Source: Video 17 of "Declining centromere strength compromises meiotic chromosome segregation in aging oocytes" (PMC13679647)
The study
The authors compare oocytes from reproductively young and older female mice, and alter the levels of centromere proteins (CENP-A, CENP-C) in living oocytes to test what they do in meiotic chromosome behaviour.

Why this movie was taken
It is the young control in an experiment comparing young oocytes, aged oocytes, and aged oocytes given extra CENP-C. A prophase-arrested oocyte from a young (8- to 12-week-old) C57BL/6 mouse was injected with mRNA for mNeonGreen alone (a control fluorescent protein, not fused to CENP-C), released from arrest and imaged live at 37°C. Chromosomes are labelled with H2B-mScarlet (magenta), the only channel labelled in the frames. Single panel. Confocal z-stacks were taken every 6 min; whether the frames are projections is not stated for the movie. The caption gives the period as germinal vesicle breakdown (GVBD) to metaphase II; the printed clock runs from 0.0 to 14.8 h. Scale bar 10 µm.

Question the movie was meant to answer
How are the chromosomes arranged, and how do they move, during the meiotic division of a young control oocyte?

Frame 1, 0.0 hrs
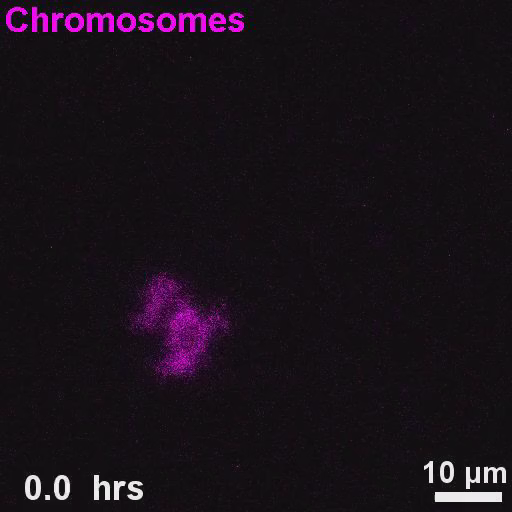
A mouse oocyte waits in prophase I with its 20 bivalents, pairs of homologous chromosomes held together by crossovers and sister-chromatid cohesion, inside a large nucleus, the germinal vesicle. On release from arrest, Cdk1 activity rises, the envelope breaks down, and the oocyte, which lacks centrioles, builds a spindle from many microtubule-organizing centres. CENP-A marks each centromere and CENP-C links it to the kinetochore, which grips microtubules. Normally the bivalents align, the spindle moves to the cortex, homologues separate into egg and polar body, and the egg's chromosomes realign and arrest at metaphase II. Cohesion and centromere proteins decline with maternal age, so this young oocyte, carrying only free mNeonGreen, sets the baseline for testing whether extra CENP-C helps aged ones.

The oocyte is now at or near GVBD: H2B-mScarlet marks chromatin in an irregular, lobed cluster about 15 µm across, with no plate or bipolar order. The bivalents have therefore probably begun to condense and gather, but spindle forces have not yet aligned them. A dimmer centre within one lobe may be where chromatin surrounded the nucleolus. The blurred, weak signal prevents counting individual bivalents, and spindle, envelope and cortex are unlabelled, so the exact moment of breakdown cannot be confirmed.

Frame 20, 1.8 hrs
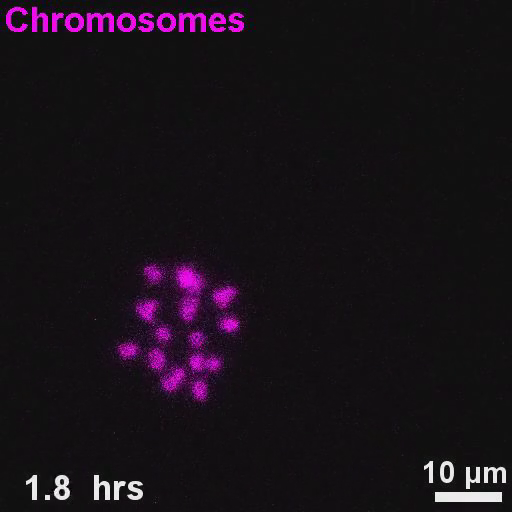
The oocyte has moved into early prometaphase I: its bivalents have condensed and come apart from one another, but they have not yet aligned. The lobed chromatin mass broke up quickly, with clumps resolving by about 0.5 h and mostly discrete bodies by 0.9 h. Each is now compact, roughly 2-3 µm across, and the H2B-mScarlet signal is more concentrated, as expected when Cdk1 activity and condensin compact chromatin, though newly made H2B-mScarlet could add brightness.

The group spread from about 15 µm to just over 20 µm, then rearranged more slowly. In other mouse oocytes, bivalents at this stage ride outward on a growing ball of microtubules before gathering into a belt. The looser centre around 0.9-1.5 h fits that, but the spindle is unlabelled. By 1.8 h the outermost bivalents on both sides have shifted inward, perhaps as congression starts or the array turns. About 14 bodies are distinguishable; the remaining bivalents probably overlap or lie out of focus.

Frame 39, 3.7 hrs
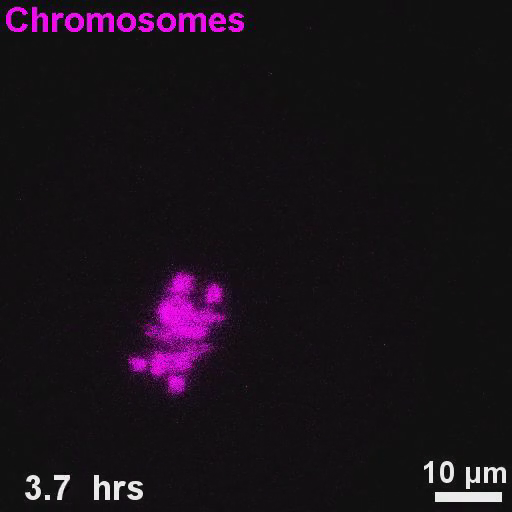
The oocyte is still in prometaphase I, but its bivalents are leaving their scattered arrangement and congressing toward the spindle's middle. At 2.1 h many lay around an open centre, which supports the earlier idea of a belt around a microtubule mass. They then closed in unevenly, regrouping until a tilted band about 19 µm long began to form by 3.1 h.

From about 2.7 h, and clearly at 3.4 h, several compact bodies became rods, many lying roughly parallel across the band. This is what one expects as a spindle becomes bipolar and homologous kinetochores are pulled toward opposite poles, while crossovers and cohesion hold the bivalent together; overlapping bivalents could exaggerate their length. In mouse oocytes, such attachments are often corrected repeatedly before they stabilise.

Alignment remains incomplete: at 3.7 h a few rounded bodies still sit at the band's edges, perhaps unaligned or seen end-on. The belt turning toward edge-on could account for part of the narrowing.

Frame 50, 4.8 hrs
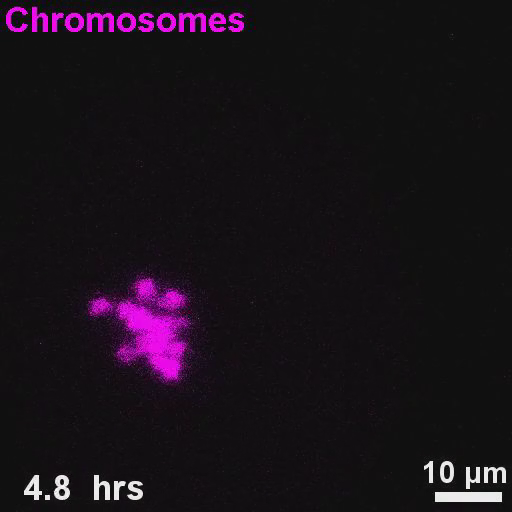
The oocyte remains in prometaphase I: its bivalents keep being pulled about and repositioned, with no lasting plate. By 4.4 h they had packed into a more compact band, but by 4.8 h rounded bodies again sit on both sides of a dense core, the farthest about 4 µm from its nearest end. Congression is therefore reversible here, as expected while kinetochore attachments are still being corrected.

The clearest sign of force came at 4.3 h, when a thin, faint extension reached about 4 µm beyond the group and was gone by 4.4 h. It was probably one bivalent stretched toward a pole that then recoiled, which would show crossovers and cohesion resisting the pull; an end moving out of focus is also possible.

The band's tilt has reversed and the group has shifted about 4 µm. The cell's own edge, faintly shown by diffuse signal in the cytoplasm, probably unincorporated H2B-mScarlet, moved only about 1-2 µm, and the group's distance from the cell's centre grew from about 5 to 8 µm. The spindle is therefore probably both turning and starting to migrate toward the nearest cortex.

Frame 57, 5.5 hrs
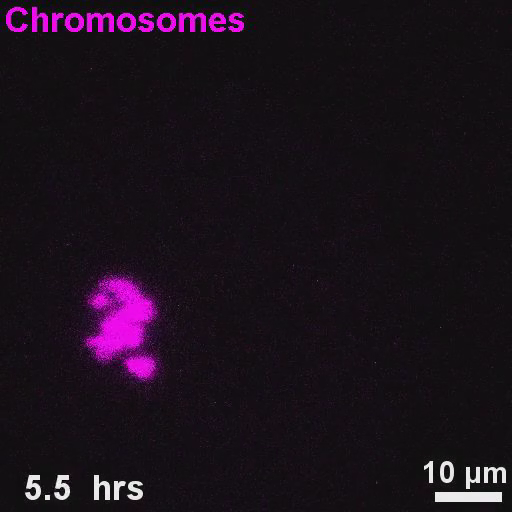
The oocyte is still in prometaphase I, but its bivalents are being drawn into a tighter, though not yet flat, plate. Between 4.9 and 5.0 h several lay as parallel rods across the group, supporting bipolar pulling on homologues that crossovers and cohesion keep joined. The group then narrowed along this presumed spindle axis, from about 15 to 11 µm, while keeping its length of roughly 15 µm.

The spindle is also probably migrating: the main group moved about 4 µm while the faint edge of the oocyte stayed nearly still, and its distance from the cell's centre grew from about 8 to 11 µm. The farthest bivalent, on the side toward the nearest cortex, barely moved; it stayed apart until 5.0 h and had apparently rejoined by 5.1 h. A pole-proximal bivalent incorporated as the spindle moves past would look like this, and so would ordinary congression during the migration.

Alignment still fluctuates: a body that lay apart at 5.1 h merged with its neighbour by 5.3 h, yet at 5.5 h the plate is bent and a clump, probably one or two bivalents, sits separately at its end. No homologue separation is visible.

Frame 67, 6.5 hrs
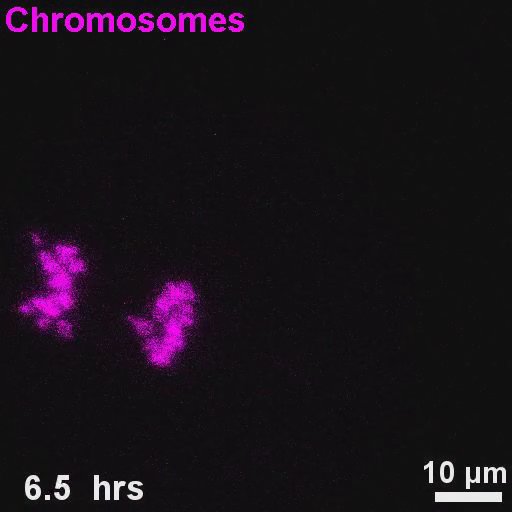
The oocyte has entered anaphase I: its homologues have separated and two chromosome sets are moving toward opposite poles. First the plate tightened. The outlying clump at its end had joined the main group as a rod by 5.7 h and was drawn in by about 6.0 h. The plate also kept approaching the nearest cortex, from about 11 to 15 µm off the cell's centre, and was still one compact, ragged unit at 6.4 h.

By 6.5 h the sets lie about 18 µm apart, each having moved roughly 9 µm from the former plate. The first 18 µm of separation therefore took no more than about 6 minutes, after hours of slow alignment. This is what abrupt APC/C activation would produce: separase cuts arm cohesin, releasing crossovers, while shugoshin protects the pericentromeric cohesin that keeps sister chromatids paired.

No chromatin remains midway, but one body trails the main mass of one set by several µm, facing its sister set. It may be a mildly lagging chromosome. Individual chromosomes cannot be counted, so equal segregation is unproven, and no polar body has yet formed.

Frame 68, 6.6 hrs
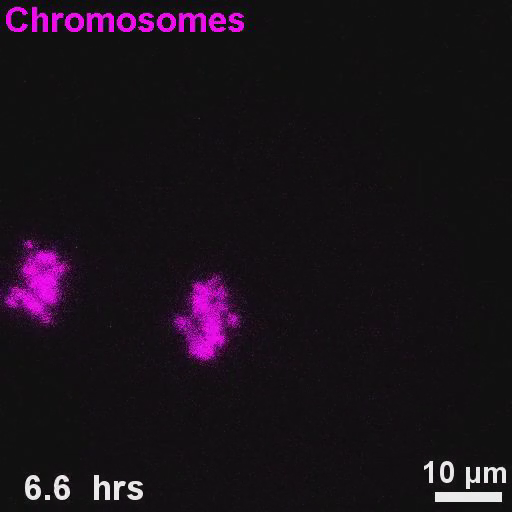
The oocyte is continuing anaphase I and beginning to extrude its polar body: its two sets of homologues have moved from about 18 to 25 µm apart in roughly 6 minutes, already slower than the first burst. At this distance, shortening of kinetochore fibres is probably being supplemented by spindle elongation, although the unlabelled microtubules prevent separating the two.

One set travelled about 6 µm and the other only 2-3 µm, but the faint edge of the oocyte shifted some 8-9 µm in the same direction as the faster set and now bulges toward the slower one. The faster set is therefore not being pushed deeper into the egg; rather, the cell body moves away from the slower set, which is probably entering the forming polar body. In other mouse oocytes the spindle migrates again after anaphase onset and makes the cortex protrude in this way (PMC6168559).

The trailing body has kept pace with its set, still about 4 µm behind its centre. It is therefore probably attached and moving poleward, which weakens the case for a serious lagging chromosome. The opposite set has drawn into a shorter cluster, from about 16 to 13 µm, probably as its chromosomes converge toward the pole. No chromatin bridges the gap.

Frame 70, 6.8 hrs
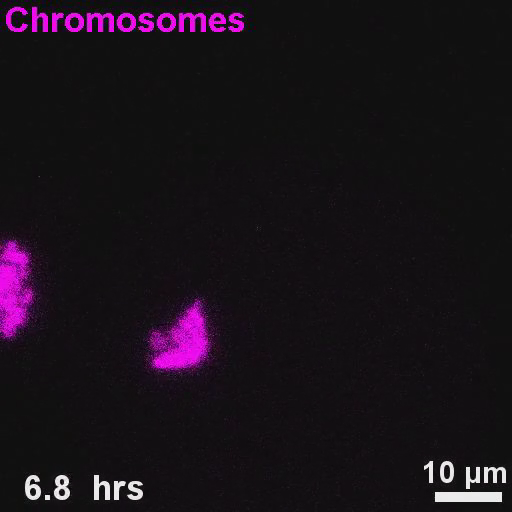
The oocyte is passing from anaphase I into polar-body extrusion: poleward separation has peaked, and each set of homologues is packing together. The sets moved from about 25 to at least 29 µm apart by 6.7 h, but by 6.8 h the gap between them has already narrowed by about 3 µm. One set is cut off by the field edge, so its true distance is uncertain. That set lies beyond the faint edge of the egg's cytoplasm and its partner inside it, so it is the polar-body set and the complete set is the egg's.

The egg's set has condensed from an irregular column into a smooth crescent, its hollow facing its sister set. Chromosomes converging on one pole, kinetochores leading and arms trailing, could produce this shape, though the set may also have turned. The trailing body now lies within the hollow, close to its neighbours, further weakening the case for a serious laggard.

The egg's set also shifted about 5 µm, partly toward its sister, while the cell body moved about 8 µm in another direction. It therefore ends about 14 µm from the egg's centre instead of 7, drawn back toward the cortex beside the polar body, probably by the remaining spindle between the two sets.

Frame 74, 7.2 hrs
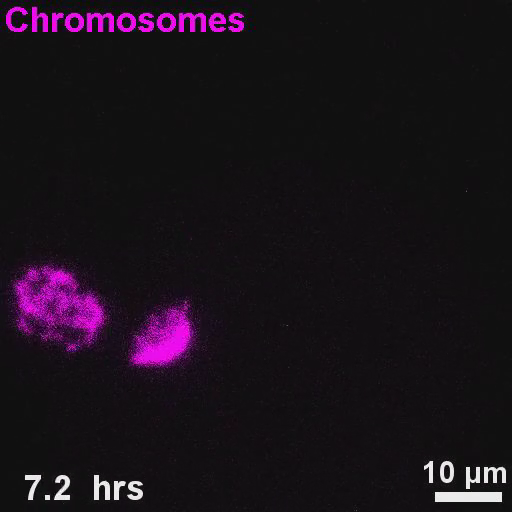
The oocyte is leaving anaphase I for telophase and cytokinesis: the two chromosome sets have stopped separating and come back toward each other. The gap between them closed steadily from about 17 to 4 µm in 24 minutes, mostly through movement of the set that had been cut off by the field edge. In another control oocyte of this study with labelled microtubules, the sets also drew together as the spindle midzone narrowed between egg and polar body; the axis tilting out of view could also shorten the apparent gap. No bridge joins the sets, so this need not mean failed segregation.

The sets now differ in packing. The incoming set has loosened into an open network about 13 µm across, though turning toward face-on could contribute. Its partner remains a dense dome about 9 µm across, with the former trailing body no longer distinguishable. The loose set lies outside or at the egg's faint edge throughout, so it is most likely in the polar body, while the compact set stays inside and is the egg's.

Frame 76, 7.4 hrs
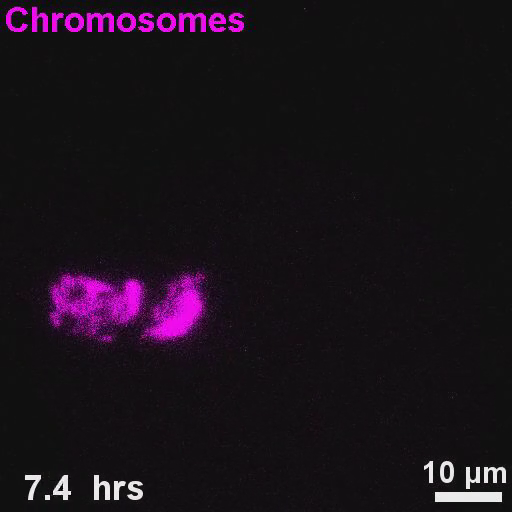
The oocyte remains in the transition from anaphase I to telophase: its two chromosome sets continue to approach each other but stay distinct. Their centres close from about 16 to 12 µm, leaving a gap of roughly 1-2 µm. Both sets move about 5 µm, and the line joining them turns by some 10-15°, while the faint edge of the egg barely shifts. The polar body and its set are therefore probably being drawn over the egg's surface by the constricting midzone; tilt in depth could add to the apparent closeness.

The looser, polar-body set is reorganizing unevenly. On the side facing its partner, chromatin gathers into a dense bar about 6 µm long, while the rest stays an open network around a small hollow. Some chromosomes may be clustering there through residual spindle microtubules, or a sheet of them may have turned edge-on. The egg's set keeps its dense, outward-facing cap, with fainter chromatin toward the gap. No second-meiotic plate is evident.

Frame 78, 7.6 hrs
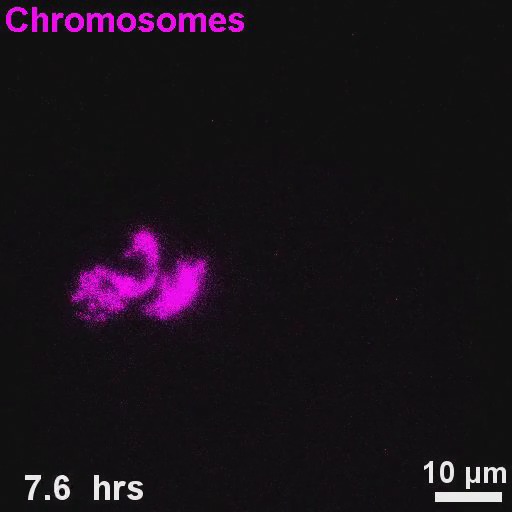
The oocyte is still between anaphase I and a recognisable second-meiotic spindle, and its polar-body chromosome set is being actively reshaped. The dense bar in this looser set lengthens from about 6 to 8 µm by 7.5 h, then becomes a curved arm reaching roughly 6 µm beyond the network, to which it stays joined at its base. Such a fast, directional change suggests that several adjoining chromosomes are being drawn out by microtubules, perhaps remnants of the first spindle left in the polar body; another control oocyte of this study with labelled microtubules kept such a remnant there. Cortical flow or squeezing by a cleavage furrow could also bend the group. The progressive lengthening makes simple turning edge-on a less complete explanation, though rotation may contribute.

The remaining network has contracted, consistent with chromosomes moving into the arm. The egg's set stays compact and shifts about 3 µm, partly because the whole egg moves about 2-3 µm in a similar direction. The sets now nearly touch in projection, but no clear bridge joins them.

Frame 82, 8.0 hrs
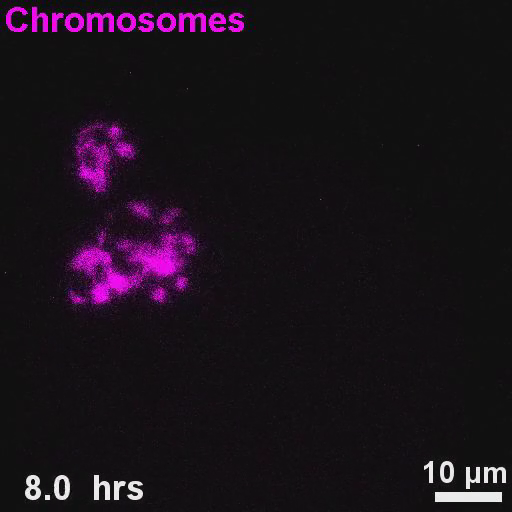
The polar body's chromosome set is pulled in two by what looks like a second poleward movement, while the egg's set begins to come apart into chromosomes. The arm's tip advances about 5 µm every 6 minutes. By 7.8 h the arm has broken away as a crescent with thin trails pointing back at the remainder, as if kinetochores lead and chromosome arms lag. This shape and speed favour microtubule pulling over cortical bending.

The movement slows by 8.0 h, with the detached group's centre about 17 µm from the rest and just beyond the egg's faint edge, as expected inside a polar body. The remainder meets the egg's compact set in projection by 7.9 h, probably overlapping it in depth. The egg's set then loosens into discrete bodies about 1.5-3 µm across, suggesting entry into prometaphase II; the detached group opens too.

The three masses therefore still trace to two sets, one of them divided. In other mouse oocytes the protection of pericentromeric cohesin and the joint orientation of sister kinetochores are lost after meiosis I (PMC8629431), so the polar body's sisters could separate on leftover microtubules, but a disorderly scattering of intact chromosomes would look the same. Chromosome numbers remain uncountable.

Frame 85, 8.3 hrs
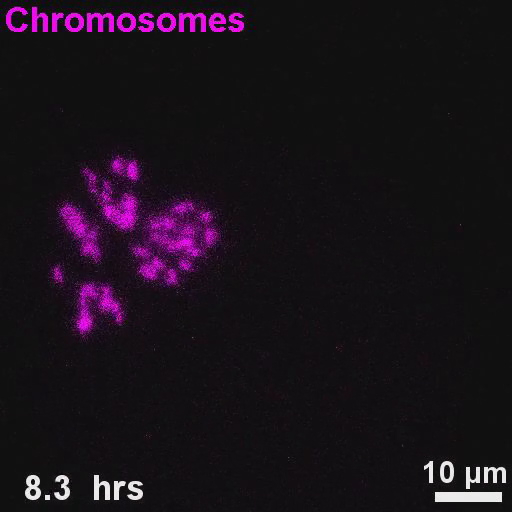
The two chromosome sets can now be told apart again: the egg's stays together as a loose, roughly round group about 12-13 µm across, and the polar body's is drawn into parts. Most rearrangement occurs by 8.2 h. The overlapping mass comes apart, and within the polar-body set two clumps joined by a thin strand at 8.1 h separate as it disappears, probably because chromosomes or their arms were pulled apart.

The detached group moves back about 6 µm, so by 8.3 h a rod-like cluster lies between it and a lower, arched group, with one stray body beside them. All these parts derive from the looser set and span about 27 µm along the side of the egg. Leftover microtubules may have spread these chromosomes without a spindle able to gather them, or the polar body may itself be elongated; neither its membrane nor its microtubules are labelled.

The egg's chromosomes lie as separate bodies with no plate, as expected of early prometaphase II on a newly forming spindle.

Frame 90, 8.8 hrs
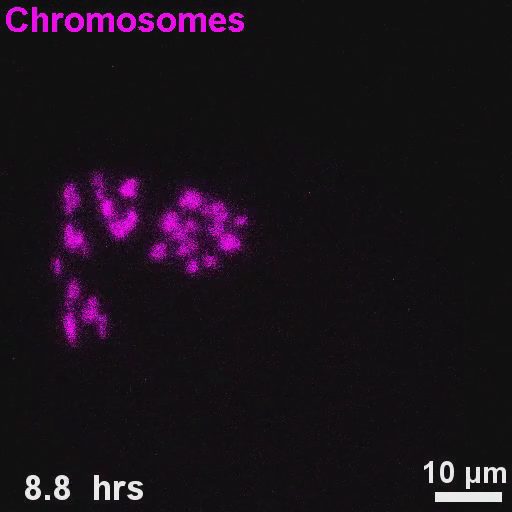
The two chromosome sets now behave differently: the polar body's scattered set has almost stopped rearranging, while the egg's round group keeps remodelling, as expected of an active prometaphase II. In the scattered set, the rod-like cluster splits in two and the array turns upright by about 8.5-8.6 h. Its pieces then hold nearly the same places through 8.8 h, still spread over about 26 µm, with no congression.

Chromosomes in the round group change neighbours between successive frames. They pass through a partly ring-like arrangement near 8.7 h and resolve into about a dozen compact bodies by 8.8 h, with others probably overlapping. The group shifts about 3-4 µm away, opening a clear gap.

Dynamic kinetochore attachments on a new spindle could drive this mixing, whereas polar-body chromosomes often lack an effective spindle. The difference in activity therefore fits the identities traced from anaphase, although the microtubules themselves are not labelled.

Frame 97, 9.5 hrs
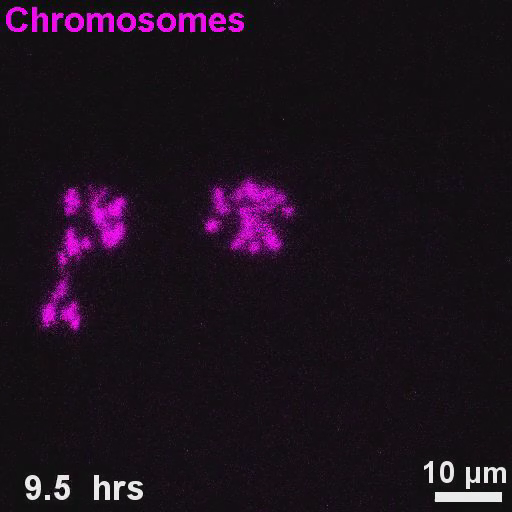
The egg's presumed chromosome set continues prometaphase II as a unit that is being remodelled and carried away from the other set. Its chromosomes keep regrouping within an area roughly 11-14 µm across: an elongated body juts out at 9.1 h, and by 9.5 h many crowd into a dense core with a few small bodies at the edge. Microtubules are probably still testing and correcting kinetochore attachments, because no stable plate has formed.

The scattered set remains almost frozen until 9.4 h, strengthening its assignment to a polar body without an effective spindle. Then, within one 6-minute step, its span shrinks from about 26 to 22 µm and its pieces tilt and crowd together, just as the round group makes its largest jump, about 4 µm. The gap widens overall from about 2 to 12 µm. This coincidence favours oocyte rotation or slippage of the polar body over independent spindle forces, although spindle movement along the cortex could contribute. The round group stays intact, so this is not anaphase II.

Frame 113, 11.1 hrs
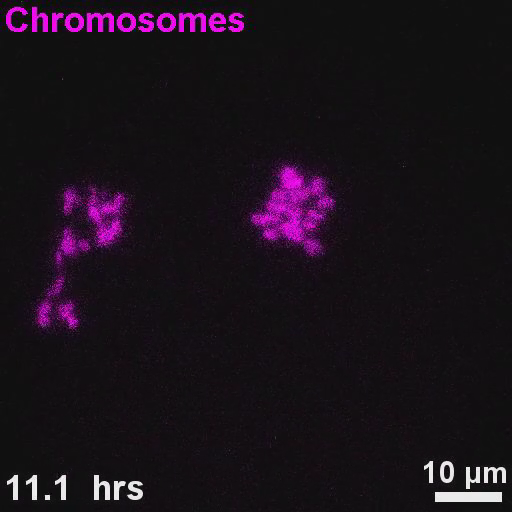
The egg's chromosomes remain in prometaphase II or an early, unsettled metaphase II: they keep exchanging neighbours but hold together in a group about 11-14 µm across. An outlying body drew in by 10.3 h, when the group became rounder and partly ring-like. Another projected from the opposite edge by 11.1 h, so congression probably remains incomplete. A metaphase II plate viewed along the spindle axis would also form a round disc, so the lack of a narrow band does not prove misalignment.

After barely shifting until 10.0 h, this group travels about 7 µm away from the scattered set over roughly an hour. The egg's faint outline does not move sideways, and the group stays about 20 µm from its centre, so it travels around the periphery: the spindle is drifting along the cortex, or the egg is turning beneath a fixed polar body.

The polar-body set keeps its place and arrangement but begins to fade: its H2B-mScarlet signal, steady from about 9 to 10 h, starts to fall near 10.3 h and is down by roughly 30% at 11.1 h, while the egg's set stays as bright. So abrupt a start argues against simple bleaching and suggests that polar-body chromatin is beginning to lose histones or deteriorate.

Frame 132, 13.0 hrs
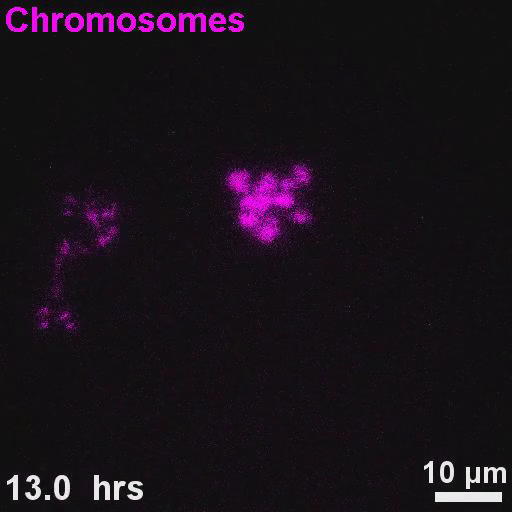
The egg's chromosomes remain in prometaphase II or an unsettled metaphase II, held as one group about 12-14 µm across but still repositioned within it. A two-lobed body stands apart on the far side at 11.7 h and is back against the group by 12.1 h; a smaller one lies apart on the polar-body side at 11.9 h and rejoins just as quickly. The group then looks partly ring-like near 12.4 h, and by 13.0 h separate bodies again sit at its edges. Kinetochore attachments are probably still turning over; a plate seen end-on could explain the round outline, but less easily the repeated outliers.

The group also moves back about 3-4 µm toward the scattered set, mostly by 12.1 h. The earlier travel was therefore not a sustained one-way drift, and spindle wandering or egg rotation fits better.

The polar-body set stays in place and keeps losing H2B-mScarlet, by another two-thirds or so, while the egg's set stays bright. All its scattered pieces dim in step, as expected if they share one cell, and they stay sharp, so moving out of focus is a poor explanation. Deteriorating chromatin or loss of histones without replacement fits better, as in a failing polar body.

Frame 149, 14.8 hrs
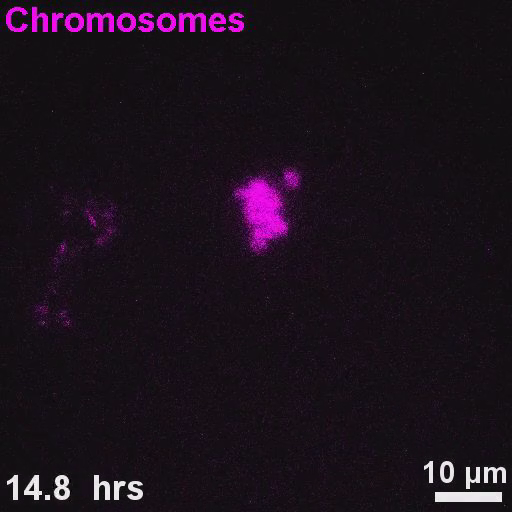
The egg's chromosomes finally congress into a plate-like band, so this set is probably reaching metaphase II, though not with every chromosome aligned. Most of the gathering occurs by 13.6 h, as separate bodies at the edges join a dense core; the group then tightens unevenly. Its width falls from about 13 µm to 7-8 µm for the main mass, while its length stays near 11-12 µm. Narrowing along one axis suggests bipolar pulling on sister kinetochores, with pericentromeric cohesin resisting, although a plate turning edge-on could contribute.

One body, about 2.5 µm across, is an outlier for almost the whole period: it stands up to 3 µm clear of the group at 13.1-13.7 h, moves in and touches it near 14.1 h, but is apart again at 14.4 and 14.8 h. It is probably a chromosome with unstable attachments; a prematurely separated chromatid cannot be excluded. Another, projecting toward the polar-body set at 14.4 h, is largely drawn in by the end.

No sister separation is seen, consistent with metaphase II arrest. The polar-body set fades to a small fraction of its earlier signal without congressing, supporting its identity.

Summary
A mouse oocyte must separate homologues once, discard one set in a polar body, and hold the other at metaphase II. Here its bivalents, marked by H2B-mScarlet, resolved from a lobed mass by 0.9-1.8 h. They congressed slowly and reversibly from about 2 to 6 h, probably while kinetochore attachments were corrected, and from about 4 h the whole group moved some 9 µm toward the nearest cortex, as expected of spindle migration. A compact, ragged plate was still intact at 6.4 h. Anaphase I was abrupt: two sets were 18 µm apart one frame later and at least 29 µm apart by 6.7 h, as expected when separase cuts arm cohesin. One set lay beyond the egg's edge, faintly shown by diffuse cytoplasmic signal, so it is the polar body's. The sets then came back together, nearly touching by 7.6 h, and the polar-body set was drawn apart at 7.6-8.3 h, became mostly static, and faded from about 10.3 h. The egg's set kept remodelling, then gathered from about 13.6 h into a plate-like band, with one chromosome body still apart at 14.8 h. Spindle, membrane and centromeres were unlabelled, so the forces are inferred.

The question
The movie answers this partly. It clearly shows the sequence of movements in this oocyte: scattered bivalents (1.8 h), a fluctuating band (3.7-5.5 h), a compact but ragged plate (6.3-6.4 h), rapid separation into two sets (6.5-6.8 h), and late congression into a second plate-like band (13.6-14.8 h). One body trailed its set at 6.5-6.6 h but kept pace and joined it by 6.8 h, so no serious laggard or persistent bridge was seen. Metaphase II alignment was slow and incomplete: the egg's band appeared about 7 h after anaphase I, against roughly 2-3 h in two other control oocytes of the study, although an end-on plate could have been missed earlier. Chromosomes could not be counted, so accurate segregation is unproven. One young control cannot by itself show effects of age or CENP-C.

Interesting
The polar-body set was pulled into parts at 7.6-8.3 h, at up to 5 µm per 6 minutes, then nearly froze. Its chromosomes may have engaged leftover spindle microtubules, and its sisters may even have separated. I am confident of the motion and that these parts come from one set, but not of the cause; imaging tubulin and centromeres, with nocodazole added just after anaphase I, would test this.

That set held its H2B-mScarlet signal until about 10 h, then lost about half by 11.6 h and roughly 90% by the end, in all its pieces together, while the egg's set stayed bright. The sudden start and shared course suggest deteriorating polar-body chromatin or histone loss rather than simple bleaching or defocus, but the cause is unproven; less frequent imaging, a DNA dye and a viability marker would separate these.

One body about 2.5 µm across lay outside the egg's plate for most of 13.1-14.8 h, even in this young oocyte. It may be an unstably attached chromosome or a prematurely separated chromatid. The separation is clear, its identity is not; labelling and counting centromeres and kinetochores, with longer imaging, would distinguish them.

